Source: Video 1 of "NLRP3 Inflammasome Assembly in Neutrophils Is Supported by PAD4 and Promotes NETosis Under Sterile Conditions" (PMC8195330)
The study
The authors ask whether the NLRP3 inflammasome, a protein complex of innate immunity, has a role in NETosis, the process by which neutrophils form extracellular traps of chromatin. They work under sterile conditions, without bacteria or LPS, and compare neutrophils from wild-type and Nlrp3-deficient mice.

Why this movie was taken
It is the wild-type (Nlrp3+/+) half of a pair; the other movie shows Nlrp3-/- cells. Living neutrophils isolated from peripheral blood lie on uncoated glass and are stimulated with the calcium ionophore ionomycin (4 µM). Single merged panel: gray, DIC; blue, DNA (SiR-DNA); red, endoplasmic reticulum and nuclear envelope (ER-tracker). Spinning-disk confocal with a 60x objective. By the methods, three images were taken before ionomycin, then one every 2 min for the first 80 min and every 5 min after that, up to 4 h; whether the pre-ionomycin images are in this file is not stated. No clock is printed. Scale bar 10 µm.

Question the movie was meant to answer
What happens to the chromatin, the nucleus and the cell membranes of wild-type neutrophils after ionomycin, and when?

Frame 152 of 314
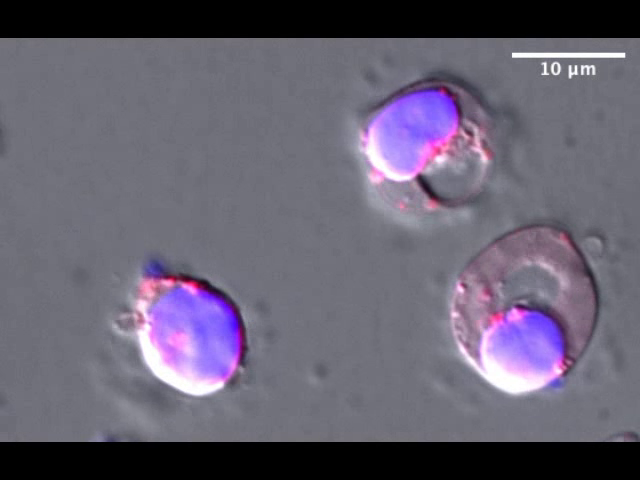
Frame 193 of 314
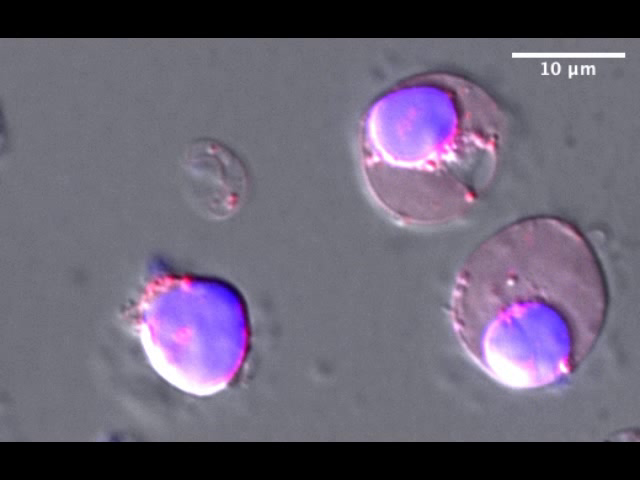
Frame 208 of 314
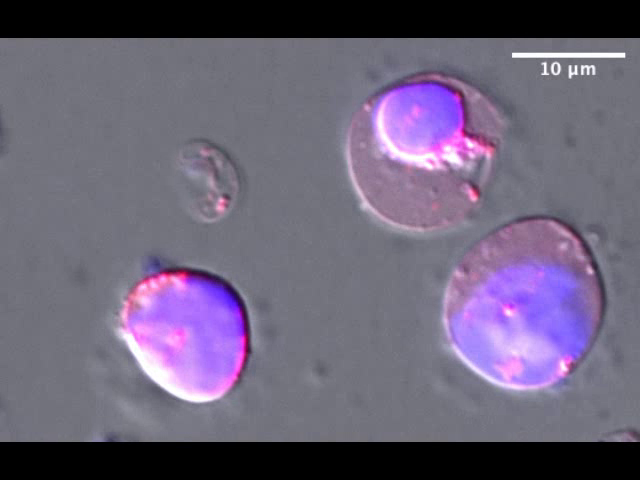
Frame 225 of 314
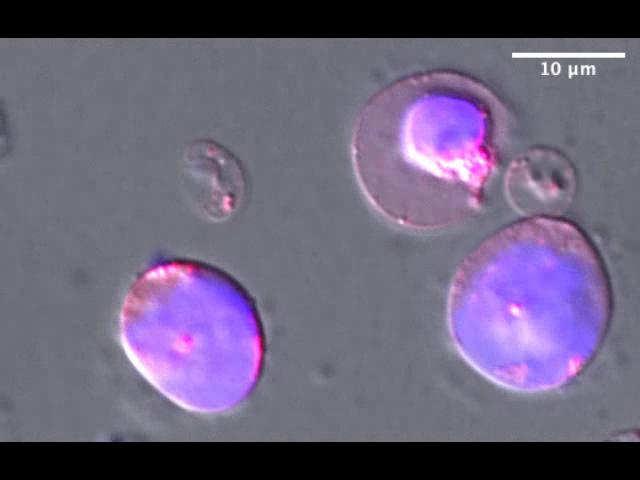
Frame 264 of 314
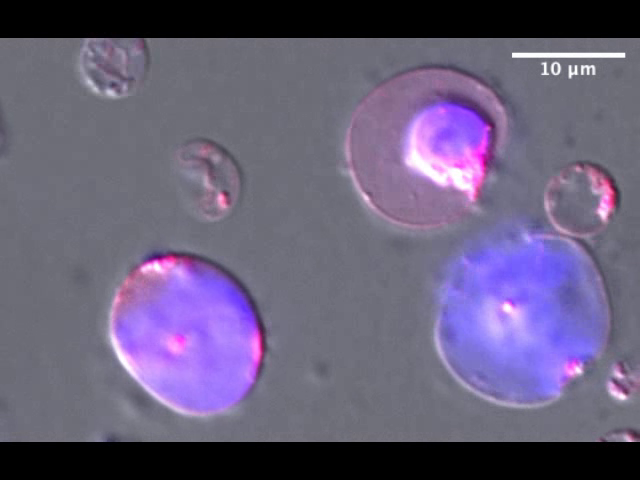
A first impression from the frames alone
The two vacuoles end differently, and only the one that collapses into the cytoplasm is followed by nuclear opening. In the lower right cell the vacuole rim turns granular (161-179), the ER-tracker haze fills its space (about 188), and the DNA jumps outward by 197, roughly two images later. In the upper cell the vacuole shrinks to a wedge and disappears around 208-223. The haze does not appear to fill that place: the cell keeps a flat or notched side where the ER clump forms the border, and its nucleus never opens. This suggests inward rupture in one cell and outward discharge or flattening in the other. If the vacuole is endolysosomal or made of fused granules, inward rupture would release proteases and ions near the nucleus. From established knowledge, lysosome rupture can activate NLRP3, so the idea bears on the study's question. The link is inference from one cell of each kind; the left cell expanded its DNA with no comparable vacuole, so the route cannot be obligatory.

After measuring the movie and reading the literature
Vacuole fate does not explain nuclear opening
Five dying mouse neutrophils in two movies had large clear vacuoles; four lost the vacuole while the nucleus was still closed and only one of those four then opened its nucleus, while the fifth opened first, so a link between vacuole fate and nuclear opening is not shown.

The claim needs three tests that the movie cannot give: proof that a vacuole ruptured or discharged (content dye), its identity (membrane label), and position in depth (z-stack). A fourth, whether order and outcome repeat, could be run and came out against a general link.

Seen: in the lower right wild-type cell the vacuole becomes granular and haze takes its place. The haze-free area falls from 20 to 9 µm2 between frames 117 and 177 and fixed-point haze rises 5 to 31 by 194. This takes about half an hour, so "rupture" is not the natural word. DNA area then doubles in one interval, 5871 to 11981 pixels. The upper cell's cavity also shrinks slowly, 16 to 0.3 µm2, at the cell edge; a notch remains and the nucleus stays closed. No discharge event is visible.

Counting both movies, 5 cells had large vacuoles. Four lost them with the nucleus still closed, and 1 of these 4 then opened. The other three are the wild-type upper cell and two Nlrp3-/- cells, one with inward collapse and one with shrinkage at the edge. The fifth, Nlrp3-/- top, partly opened its nucleus while vacuoles were visible, although their contrast had started to slip slightly. One wild-type cell opened with no comparable vacuole. Inward loss was followed by opening in 1 of 2 cells and edge loss in 0 of 2; this leans the claim's way but carries no weight at this size. If rupture acted through NLRP3, the knockout cells would not test it, so the wild-type idea is unsupported rather than disproved.

The cause of the shrinkage is untested. General swelling with thinning cytosol fits the upper cell, but the lower right cell grew most while its vacuole was growing, its haze brightened, and the third knockout cell shrank its vacuole without clear growth.

The paper plots nuclear burst in about 60% of wild-type and 36% of knockout cells, so mixed outcomes are expected. Figure 4D shows a vacuolated knockout cell without comment; no discussion of vacuoles was found. Two vacuole fates are documented with dyes in pancreatic cells, and ionomycin-induced membrane pores before DNA release in human neutrophils. What is left is a description of five cells.

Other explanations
1. Inward rupture opens the nucleus, perhaps through NLRP3. For: order and short lag in 1 wild-type cell; inward 1 of 2 opened against edge 0 of 2. Against: slow shrinkage; 1 wild-type cell opened without a vacuole; the Nlrp3-/- top cell opened first. Nlrp3-/- left is neutral if NLRP3 acts downstream. About 0.06.
2. Outward discharge in the upper cell. For: cavity at the edge, thin outer rim, final notch. Against: gradual loss, no single-image event, no drop in outline; that outline can miss an opened cavity. About 0.25; effect on the nucleus untested.
3. Focal or contrast loss. For: single plane; in the lower right cell the DIC arc persists while the confocal hole shrinks. Against: Nlrp3-/- left outline visibly rounds up at the same time. About 0.25 as a contributor.
4. The nucleus or cytosol squeezes the vacuole out. For: 16% DNA creep as the hole closes. Against: shrinkage began earlier, about frame 134. About 0.2.
Rivals 2-4 are not exclusive.

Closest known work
Nearest in two-fate idea: PMC6023832 (passages opened). Pancreatic acinar cells; dye-loaded giant endocytic vacuoles rupture into the cytosol or fuse with the plasma membrane; death about 27 min after rupture. Same: the two proposed fates. Differs: cell type, and fates proven with dye there, not here.
Nearest in system: PMC5423591 (passages opened). Human neutrophils, live imaging; ionomycin gives membrane pores and PI entry, then DNA leakage, without the nuclear swelling first seen with PMA. No vacuole passage returned.
PMC6138659 (passages opened): PMA-stimulated human neutrophils; lamin layer tears as chromatin swelling starts, and swelling drives rupture. No vacuole role in the passages read.
PMC7200749 (passages opened): N-GSDMD goes to azurophilic granules and elastase leaks to the cytosol, downstream of NLRP3; not giant vacuoles.
PMC7132277 (not in the open collection): endomembrane disassembly in NETosis, known from its title only.
Left as new: only a description of vacuole loss in 5 ionomycin-treated cells, with no shown link to nuclear opening.

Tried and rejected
Abrupt rupture (lower right): rejected as main reading, change spans many images. Held frames as cause: lags counted in images. General swelling and thinning: tested in a check, mixed or contrary, so dropped as a general explanation. Outline methods: a check failed (whole box selected); a check is usable for the wild-type cells to about frame 215, though it includes some halo and clips cells at the box edge, but failed for Nlrp3-/- left and top (for example 95 µm2 at 211 although the cell is larger), so their swelling is seen by eye only. The third-cell rim measure in a check stayed flat (about 151-163), because the box includes the bright nuclear edge; it does not show the vacuole loss, which rests on pictures. Cavity measure: unreliable before frame 87, floor about 5 µm2. Upper-cell DNA values in a check after about frame 207 may include neighbour signal; a check used instead. The DNA measure does find the openings visible by eye (3 cells), so its lack of a step in the others counts; but DNA area drifts upward late in the closed Nlrp3-/- cells too (left 3852 to 4350, third 3723 to 4651 px).

